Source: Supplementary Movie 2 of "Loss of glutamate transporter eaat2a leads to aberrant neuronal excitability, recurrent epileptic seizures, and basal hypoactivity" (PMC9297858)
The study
EAAT2a, found mainly on astroglia, removes the excitatory transmitter glutamate from around synapses. The authors make zebrafish lacking eaat2a with CRISPR/Cas9 and compare brain activity and behaviour in mutant larvae and their siblings.

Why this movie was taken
It shows an unmutated eaat2a+/+ larva, the comparison for the mutants, at 5 days post fertilization. All neurons express the calcium sensor GCaMP5G (elavl3 promoter; shown in grey, brighter when calcium rises, a readout of neuronal activity). The larva is held in low-melting agarose with its tail free, and no stimulus is described for this recording. Single panel, epifluorescence microscope, 20x water immersion objective, brain in what appears to be dorsal view. The paper measures the whole brain, anterior forebrain, midbrain and hindbrain in such recordings. Methods give 4 frames per second; the movie is described as real time. The printed clock runs from 00:00:00 to 01:31:00, read as minutes:seconds:hundredths (365 frames, about 91 s). No scale bar in the frames.

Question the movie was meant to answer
What does neuronal calcium activity look like across the brain of an eaat2a+/+ larva over this period, and does it change in time or between regions?

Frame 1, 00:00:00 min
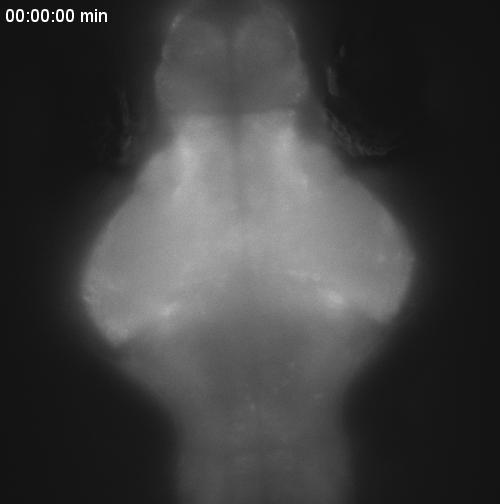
In this larva, neurons from the forebrain to the hindbrain exchange excitatory signals mostly through glutamate, and astroglia keep those signals brief. Transporters such as EAAT2a draw glutamate out of the space around synapses, which limits how long receptors stay activated and how far excitation spreads. Because this animal has intact eaat2a, the recording asks how an unstimulated brain behaves when that clearance works. When neurons fire, calcium enters through voltage-gated channels and glutamate receptors, and GCaMP5G brightens, then fades over a second or so, so it reports bursts and population activity rather than single spikes.

The brain lies with the paired forebrain lobes in front, the broad optic tecta of the midbrain behind them, and the cerebellum and hindbrain narrowing toward the spinal cord. GCaMP5G is strongest in the midbrain, with roughly paired brighter patches toward its front and along its rear border, and weaker in the forebrain and hindbrain. This need not mean the midbrain is more active: reporter level, cell density and depth also set resting brightness, and epifluorescence mixes light from many layers. No region stands out as a one-sided or brain-wide discharge, so this is probably resting baseline, but only changes over time can show activity.

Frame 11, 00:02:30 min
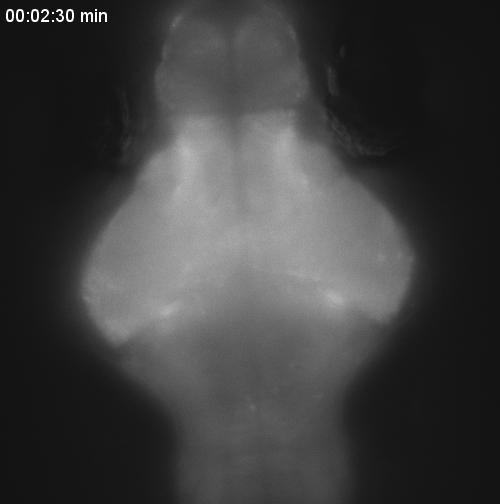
The brain stays at its resting level over these two and a half seconds: GCaMP5G neither rises nor spreads beyond frame-to-frame flicker in the forebrain, midbrain or hindbrain. The brighter paired patches at the front and rear border of the midbrain hold their place and intensity for longer than a single brief GCaMP5G transient would be expected to last. They therefore probably reflect dense reporter-filled cells or neuropil, or steady firing, rather than a burst caught at time zero, which supports the earlier reading of a resting baseline.

The neurons are not necessarily silent. Scattered firing in a few cells would be diluted by out-of-focus light from the layers above and below, so only the absence of large synchronous activity can be read here. That fits excitation staying local where glutamate is cleared, but so short a quiet stretch cannot show that EAAT2a is the reason.

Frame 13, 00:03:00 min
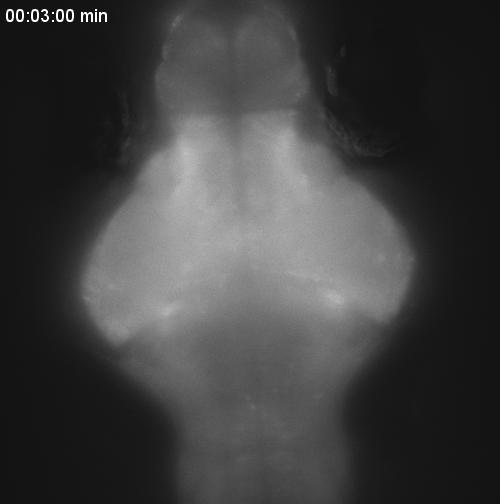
Neurons in the midbrain and hindbrain become briefly active together in this half second, in a small shared calcium rise. GCaMP5G climbs within two frames by about 5% in the outer cerebellum or front hindbrain on both sides, 2 to 3% in the central and rear hindbrain, and 2 to 4% in the front midbrain, while the forebrain rises by at most about 1%. Such a step, simultaneous at four frames per second, suits a short volley of firing that calcium and the indicator follow within a few hundred milliseconds.

In the same step the tissue at one eye jerks toward the midline, while the midbrain stays in place and equally sharp. Refocusing therefore does not explain the rise. The larva probably made a saccade-like eye movement; in other larvae, hindbrain neurons help time and generate spontaneous saccades (PMC8260785). The cerebellar, hindbrain and midbrain activity could be its command, a copy of it, or sensory input that followed; the frame rate cannot separate these. Intact EAAT2a evidently allows small multiregional activity; whether it ends quickly is not yet visible.

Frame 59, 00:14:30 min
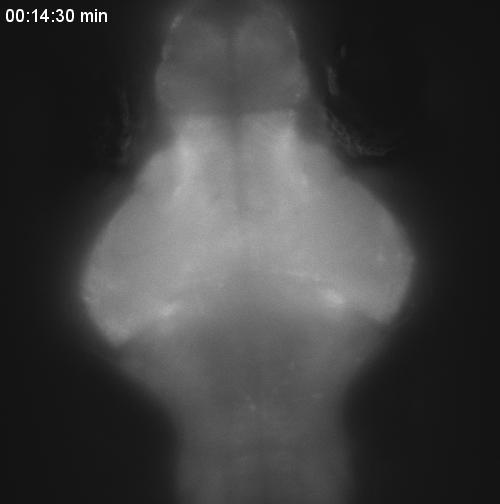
Neurons in the midbrain and hindbrain return to rest after the small shared rise, and no second one follows in these eleven and a half seconds. GCaMP5G falls to about half its gain by roughly five seconds on the clock and is close to baseline a second or two later. Pumps and exchangers clearing calcium, plus slow release by the indicator, would give this gradual fall after a brief volley.

The eye tissue that jerked inward drifts back over a few seconds. In other 5-day larvae, spontaneous saccades are likewise followed by a slow return, because the brainstem circuit that holds eye position leaks (PMC5050213), so a saccade-like movement remains the best guess here.

The paired patches at the front and rear border of the midbrain persist throughout, which supports dense reporter-filled tissue as their main source, although steady firing is not excluded. Forebrain calcium wanders by one to two percent without a clear event. The shared activity ended by itself, as expected when inhibition, recovery currents and glutamate uptake all limit it; the recording cannot weigh them.

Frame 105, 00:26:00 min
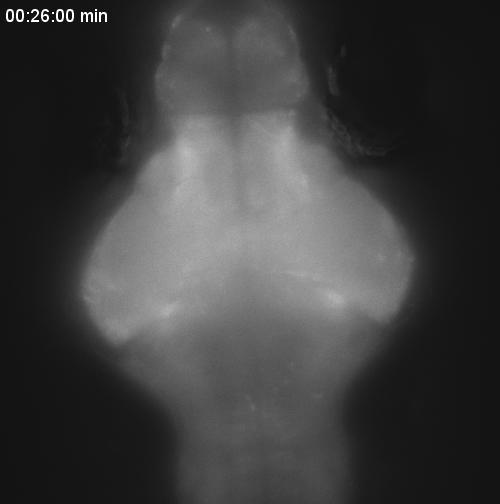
Forebrain neurons on both sides probably become slightly more active twice in these eleven and a half seconds, while the midbrain and hindbrain stay at rest. GCaMP5G rises by 2 to 3% in both forebrain lobes around 17 to 19 seconds, fades by 21 seconds, and rises again near 25 seconds; the midbrain, cerebellum and hindbrain change by well under 1%. The gain sits in patches within each lobe, and the brain and eyes do not move, so local calcium is a better explanation than lighting or tilt.

The slow course, over several seconds, differs from the abrupt shared rise near three seconds. It suits a gradual change in firing across many forebrain cells better than one volley, with the two lobes matched through commissures or common input. The tiny spot near the front of one lobe, more distinct at 26 seconds, could be one of the cells involved.

The regions can thus be active independently. That activity stays within the forebrain is compatible with local control by inhibition and glutamate uptake, but the mutant comparison is needed to test EAAT2a's role.

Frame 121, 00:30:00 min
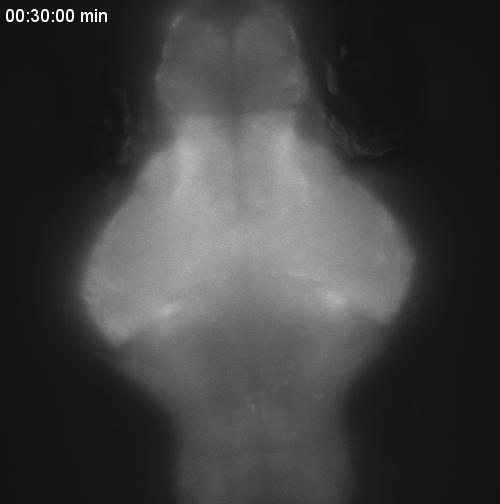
Forebrain neurons settle back from their slow rise near 25 seconds, and the midbrain and hindbrain stay at rest until the last frame of these four seconds. GCaMP5G falls by 2 to 3% in both forebrain lobes by about 28 seconds and then creeps up again slightly. The tiny spot near the front of one lobe is lost in the same period, so a neuron whose calcium returned to rest is plausible, although its focus may also have changed.

In the final frame the tissue at one eye, the same eye as near three seconds, starts to jerk toward the midline. GCaMP5G there gains about 1% in the rear and central hindbrain and the outer cerebellum, and somewhat less in the front midbrain. This is small, but it comes with eye movement just as the first rise did, so a second shared volley may be starting. Whether it grows or falls back will decide that. Until then the brain's large populations remain quiet and its paired midbrain patches unchanged.

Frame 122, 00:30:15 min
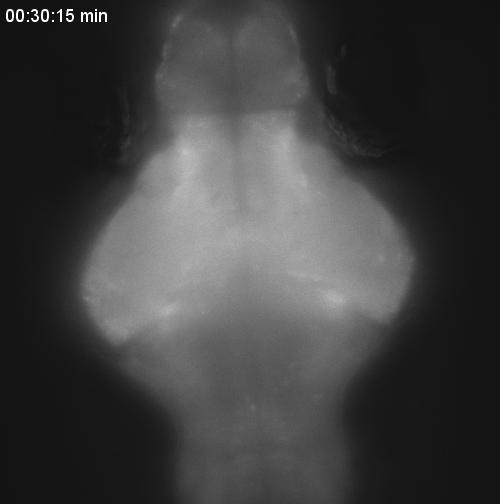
Neurons in the midbrain and hindbrain are recruited together in this quarter second, as one eye completes an inward jerk. GCaMP5G steps up to about 3% above its level a second earlier in the front midbrain on one side, the rear hindbrain and one side of the outer cerebellum or front hindbrain. The other front midbrain patch gains only about 1%, so the response is lopsided, strongest in the midbrain opposite the moving eye.

The midbrain and hindbrain themselves hardly shift or sharpen, so tissue tilting does not explain the rise. The movement is at the eye, and a saccade-like eye movement is again the best guess. Retinal axons in zebrafish cross to the opposite tectum, so visual input from the moving eye could make the midbrain response one-sided; a directional motor command could do the same. The forebrain changes little in this step.

The second coincidence of eye movement and shared calcium rise makes chance less likely. Which came first cannot be told at four frames per second.

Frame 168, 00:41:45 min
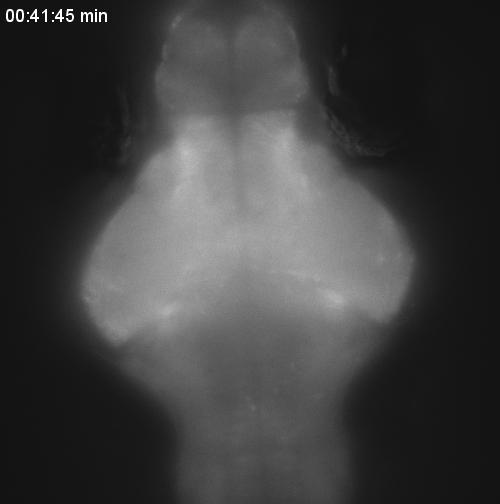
Neurons in the midbrain and hindbrain come to rest within about three seconds, are recruited again near 33.5 seconds, and settle once more by about 37 seconds. The second rise repeats the first: the same eye jerks inward within a frame, and GCaMP5G climbs by 2 to 4% in the outer cerebellum or front hindbrain and the rear hindbrain and by 2% in the front midbrain, then fades over two to three seconds while the eye drifts back. The midbrain tissue does not move measurably. A burst tied to a saccade-like eye movement is the likeliest reading, though whether it commands the movement or follows it is open.

The forebrain keeps its own time. Both lobes stay raised by 2 to 3% from about 31 to 33 seconds, drop while the midbrain and hindbrain are rising again, and rise slowly by 2 to 3% near 40 seconds, when the rest of the brain is near rest. Forebrain neurons therefore do not simply follow the eye-linked volleys. A very small eye movement at 41 seconds comes with a gain of under 1% across the brain, too little to be sure of.

Each shared rise ends without spreading further, consistent with inhibition and glutamate uptake keeping excitation brief.

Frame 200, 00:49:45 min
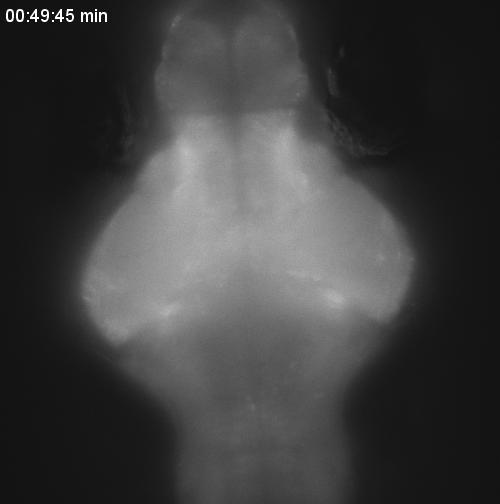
The brain rests for most of these eight seconds: GCaMP5G in the midbrain and hindbrain wanders by only about 1%, and the forebrain settles from its slow rise near 41 seconds to within about 1% of rest. The paired front and rear midbrain patches keep their brightness on both sides, as dense reporter-filled tissue would.

In the last frame the quiet begins to break. The tissue at the other eye, not the one that moved near 3, 30 and 33 seconds, starts to jerk toward the midline, and GCaMP5G gains 1 to 2% in the rear and central hindbrain and the outer cerebellum. The front midbrain gains about half a percent and the forebrain essentially nothing. Hindbrain circuits are where larval saccades are timed and generated in other work (PMC8260785), so a hindbrain lead beside eye movement would make sense, but one frame is too short to establish it.

Until this point activity has consisted of small shared volleys beside eye movements and slow forebrain changes, with no brain-wide recruitment.

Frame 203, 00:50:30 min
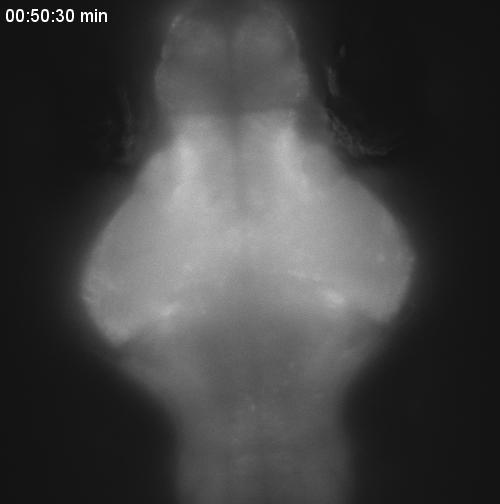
Neurons across the hindbrain, cerebellum and midbrain rise together over this three-quarters of a second, more strongly than in any earlier event. GCaMP5G gains 7 to 8% in the outer cerebellum or front hindbrain and in the front midbrain on both sides, about 5% in the central tectum and the rest of the hindbrain, and 2% in both forebrain lobes. The midbrain gain is the easiest to see because that tissue is brightest at rest.

The rear hindbrain and cerebellum are near their full rise by 50.25 seconds, when the front midbrain, especially on one side, is still climbing. Activity may therefore start in the hindbrain and reach the front midbrain a frame or two later, or the midbrain may simply fire for longer.

The tissue at one eye jerks inward as the rise begins, while the rear midbrain stays in place, so a saccade-like movement accompanies the volley and focus change does not explain it. With glutamate uptake intact, I would expect the rise to decay within seconds, but its course is not yet visible.

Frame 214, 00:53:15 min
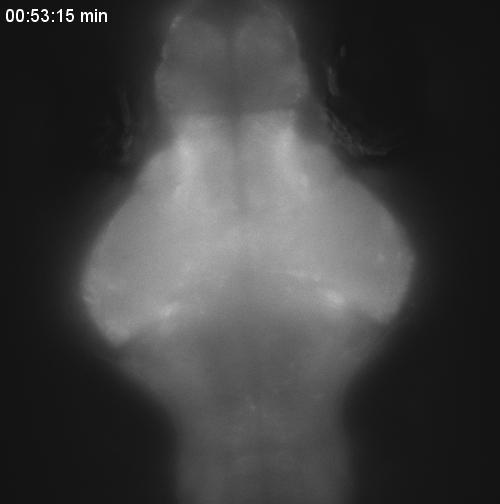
Neurons throughout the brain return toward rest over these two and three-quarter seconds, after a peak that passes from hindbrain to forebrain within about a second. GCaMP5G is already at its height in the rear hindbrain and one side of the outer cerebellum at 50.5 seconds, peaks in the front midbrain at 51 seconds (about 9 to 11% above rest), and peaks in both forebrain lobes at 51.5 seconds (3 to 4%). Such a sequence fits recruitment moving forward, but longer firing in the midbrain and forebrain would also delay their peaks.

The fall is slower than the rise, reaching half by about 52 seconds in most regions and leaving 1 to 3% by the end. This is what a short burst should leave as pumps and exchangers clear calcium and the indicator releases it. The midbrain stays in place, so focus drift does not explain the fade; the eye tissue drifts back over the same seconds.

Inhibition, the neurons' own recovery currents and glutamate uptake by astroglia probably ended the burst together; this recording cannot isolate EAAT2a's share.

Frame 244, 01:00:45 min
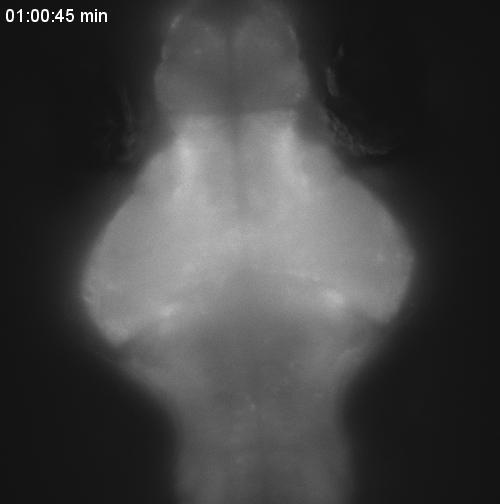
Neurons in the midbrain and hindbrain finish settling, then are recruited together again from 60 seconds, this time most strongly in the hindbrain. Between, both forebrain lobes rise slowly by 2 to 3% around 55 to 57 seconds and return by 59 seconds while the rest of the brain keeps falling, another forebrain change on its own schedule.

By the last frame GCaMP5G is up about 14% in the outer cerebellum or front hindbrain on both sides, 10% in the rear hindbrain, 7% in the central hindbrain and 4 to 6% in the central tectum and front midbrain. The forebrain gains only 1 to 2%, so light spilling from the other regions does not by itself brighten it much.

The tissue at one eye, the same eye as near 50 seconds, jerks inward at 59.75 seconds, and the hindbrain shifts briefly toward the head at 60.25 to 60.5 seconds and returns. A movement of eyes and body probably accompanies the volley. The hindbrain emphasis would suit a motor command, perhaps for the tail, but the tail is out of view. Calcium remains raised after the hindbrain has moved back, so movement alone does not explain it.

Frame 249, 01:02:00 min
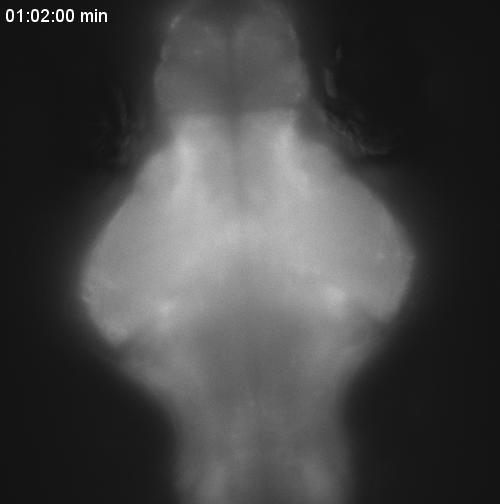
Neurons in the hindbrain and midbrain begin to relax from the rise that started at 60 seconds, but a second, stronger burst overtakes them from 61.75 seconds. GCaMP5G peaks at 61 seconds, near 15% in the outer cerebellum or front hindbrain, 12% in the rear hindbrain and 5 to 7% in the midbrain, and slips back by about a fifth in parts of the hindbrain by 61.5 seconds. Within the next two frames it jumps to 26% in the rear hindbrain, 20 to 23% in the outer cerebellum and 9 to 10% in the midbrain. Two lengthwise bands flanking the hindbrain midline brighten toward the spinal cord, and the forebrain starts to rise, by about 4%.

The brain moves as the second burst begins: the hindbrain is tugged toward the head and the tissue at both eyes shifts within one frame. Refocusing could alter some detail, but paired bands appearing with movement would fit a swim attempt or twitch, in which hindbrain motor neurons, including reticulospinal cells, drive the spinal cord. The tail is out of view, so this is a guess. A fade that outlasts the movement would favour neuronal firing.

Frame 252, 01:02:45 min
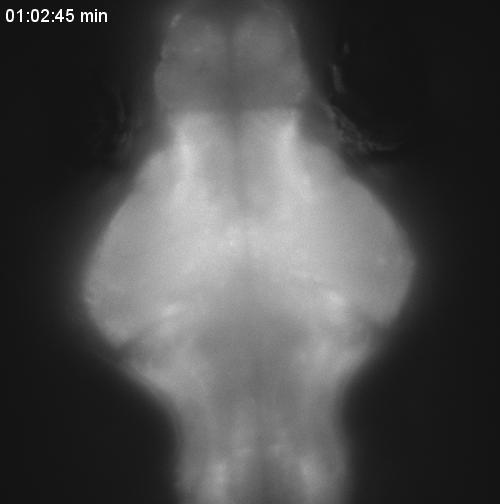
Neurons in every part of the brain are now active together, in the broadest and strongest calcium rise so far. GCaMP5G climbs frame by frame over three-quarters of a second, to about 60% above rest in the rear hindbrain, 50% in the outer cerebellum or front hindbrain, 40% in the central hindbrain and 17 to 22% in the front midbrain and central tectum. The outer tectum gains least, about 7 to 11%. Both forebrain lobes join, going from 4 to 16%, with patches standing out inside them.

Light spilling from brighter regions explains only part of the forebrain gain: at 61 seconds, when the cerebellum and midbrain were up by about 15% and 5 to 7%, the forebrain was up by no more than 2%. Its half-rise comes about a frame after that of the hindbrain and midbrain, so it may be recruited late.

The brain and eye tissue shift during these frames, so edges change sharpness, but refocusing would not readily brighten so much tissue progressively. The paired hindbrain bands still suit a motor command shared with midbrain and cerebellar circuits. Intact EAAT2a evidently permits a brain-wide burst; how quickly it ends is not yet visible.

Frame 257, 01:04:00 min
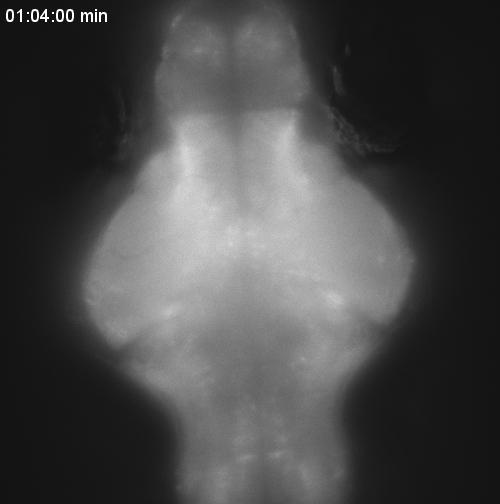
Neurons across the brain hold the shared burst for about a second and then begin to come down together. GCaMP5G peaks near 63 seconds, stays close to that level until about 63.5 seconds, and by 64 seconds has lost roughly a quarter of its gain in the rear and central hindbrain, the outer cerebellum and one front midbrain patch, and a fifth in the central tectum. The other front midbrain patch and both forebrain lobes have lost a tenth or less. Decline is thus latest at the front, though only by a fraction of a second.

A plateau this long suggests repeated firing rather than one volley. Small paired spots beside the hindbrain midline stand out from 63 seconds and persist as the bands fade, so defocus alone does not explain the fade. They could be hindbrain neurons driving movement, but the tail is unseen.

Spots in both forebrain lobes sharpen while the lobes around them stay about 16% above rest, which supports true forebrain recruitment. With EAAT2a intact, the burst has not grown into a sustained discharge, as expected if inhibition and glutamate uptake limit it together.

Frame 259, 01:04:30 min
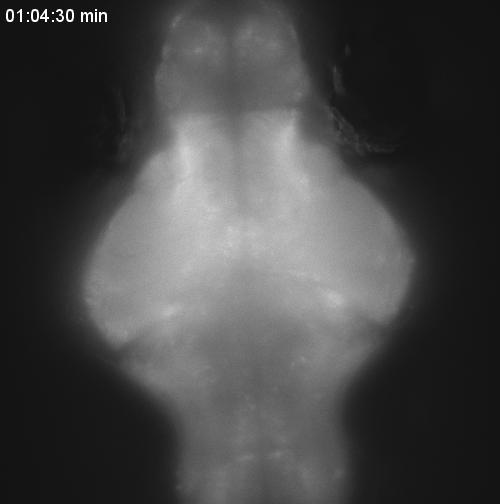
Neurons in all regions are returning toward rest over this half second. GCaMP5G falls in both frame steps, from about 47 to 31% above rest in the rear hindbrain, from about 40 to 27% in the outer cerebellum or front hindbrain, and from about 18 to 13% in the front midbrain and central tectum. The forebrain falls more slowly, from 16 to 12%. The brain and the eye tissue now hold their position, so falling calcium explains the fade better than renewed movement. The paired hindbrain spots dim with their surroundings, as expected if those cells are also clearing calcium.

The hindbrain and cerebellum lose a third of their gain, the midbrain slightly less and the forebrain about a fifth. Firing may have lasted a little longer toward the front, or calcium there may clear more slowly; the indicator's own slow release stretches every decline. The spots in both forebrain lobes remain, embedded in tissue that is still raised, which fits local clusters among the recruited cells.

No region reignites, which suggests that excitation is ending rather than circulating between regions, probably through inhibition and glutamate uptake together.

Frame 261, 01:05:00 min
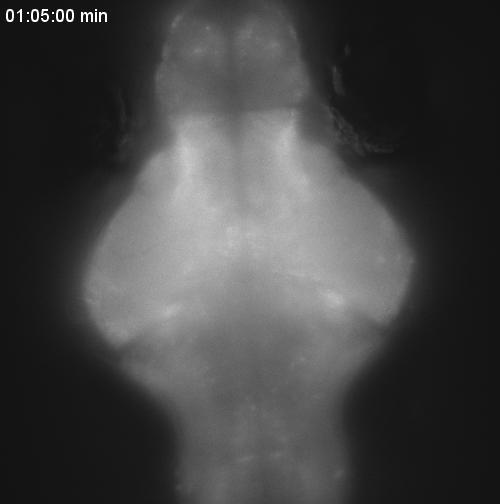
Neurons in the hindbrain, midbrain and forebrain keep clearing calcium over this half second, all declining together. GCaMP5G in the hindbrain, the outer cerebellum or front hindbrain and most of the midbrain has now fallen past half of its peak gain, and by the end both forebrain lobes and one front midbrain patch have nearly reached theirs. The largest remaining gain is still in the outer cerebellum and rear hindbrain, 16 to 21% above rest, against 8 to 10% in the midbrain and 9% in the forebrain. With no region rising again, firing has probably largely stopped, and the remaining signal is mostly calcium and indicator still relaxing.

The small paired spots beside the hindbrain midline, and one in the outer cerebellum, fade and soften, while a tiny spot at the front of one forebrain lobe and spots at the outer tectal edge become crisper. A slight settling through focus could do both, so single spots are weak evidence here. The broad fade, in tissue that barely moves, still fits a burst that ends by itself.

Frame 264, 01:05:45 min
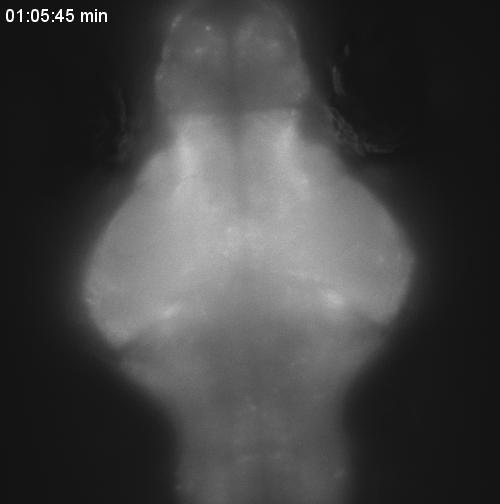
Neurons continue to relax from the shared burst over these three-quarters of a second, with no sign of renewed recruitment. GCaMP5G falls from about 9 to 5% above rest in both forebrain lobes, from 8 to 10% down to 5 to 6% in the front midbrain and central tectum, and from 16 to 21% down to 11 to 15% in the outer cerebellum or front hindbrain and the rear hindbrain. The tissue stays in place, so calcium clearance explains this decline.

About three seconds after the strongest rise, the midbrain looks brightest, but it was also brightest at rest; relative to rest, the cerebellum and rear hindbrain are furthest above baseline because they rose most. What remains could be slow calcium removal or low-level firing that has not quite stopped.

The cerebellar and paired hindbrain spots grow fainter while a tiny spot at the front of one forebrain lobe stays crisp even though the lobe around it is dimming. A single neuron still active is possible, but slight refocusing is as likely. Excitation is subsiding in every region, the forebrain included.

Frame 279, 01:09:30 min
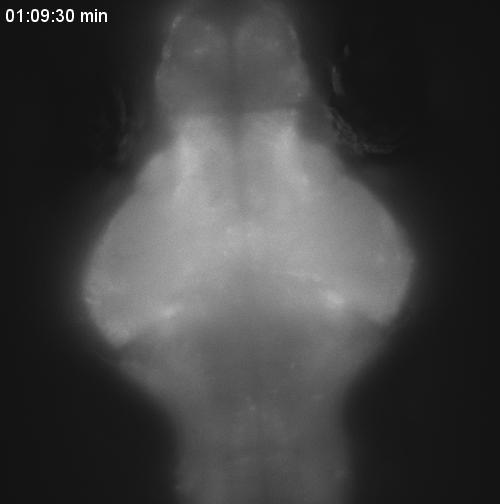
Neurons settle further toward rest over these three and three-quarter seconds, and no region fires up again. GCaMP5G sinks slowly, to about 2% above rest in the forebrain, 3% in the central tectum and 8% in the outer cerebellum or front hindbrain. This is slower than the first drop, in which most regions lost half their gain within about half a second to a second.

A small, slow tail, now nearly seven seconds past the strongest rise, outlasts what one brief volley should leave. Firing may have tapered off rather than stopped at once, or the large calcium load, greatest in the cerebellum and hindbrain, took longer to pump out. The brain stays in place, while the tissue beside the eyes is still creeping back from where the burst left it.

The tiny spot at the front of one forebrain lobe has faded, as a neuron clearing calcium would, but spots at the outer tectal edge soften too, so focus remains an alternative. With EAAT2a intact, this brain-wide event has subsided without restarting, consistent with effective inhibition and glutamate uptake but not isolating either.

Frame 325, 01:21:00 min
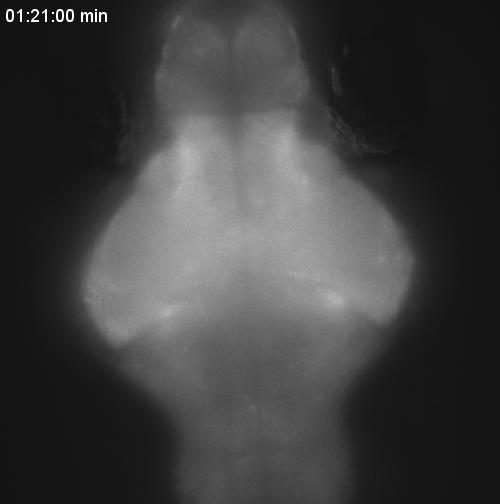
The brain finishes returning to a quiet baseline in these eleven and a half seconds and stays there, about eighteen seconds after the strongest rise. GCaMP5G in the forebrain reaches rest by about 72 seconds, the central tectum drifts from 3 to about 1% above rest, and the outer cerebellum or front hindbrain, which had risen most, goes from 8 to about 3%. No region brightens again. Over 80% of the gain had already gone when the interval began, so this is the last of the calcium being cleared, perhaps with a slight lasting change in how the tissue sits. The paired front and rear midbrain patches persist, again fitting dense reporter-filled tissue, although steady firing there remains possible.

The tissue at both eyes moves only slowly, without a jerk, and no shared rise occurs, so the pairing of the two seen earlier also holds in quiet.

The burst has not visibly set off another. Its neurons may be less excitable for a while, or the input that triggers them may simply be rare. Inhibition and astroglial glutamate uptake probably help keep local firing from spreading, but quiet alone cannot show how much EAAT2a contributes.

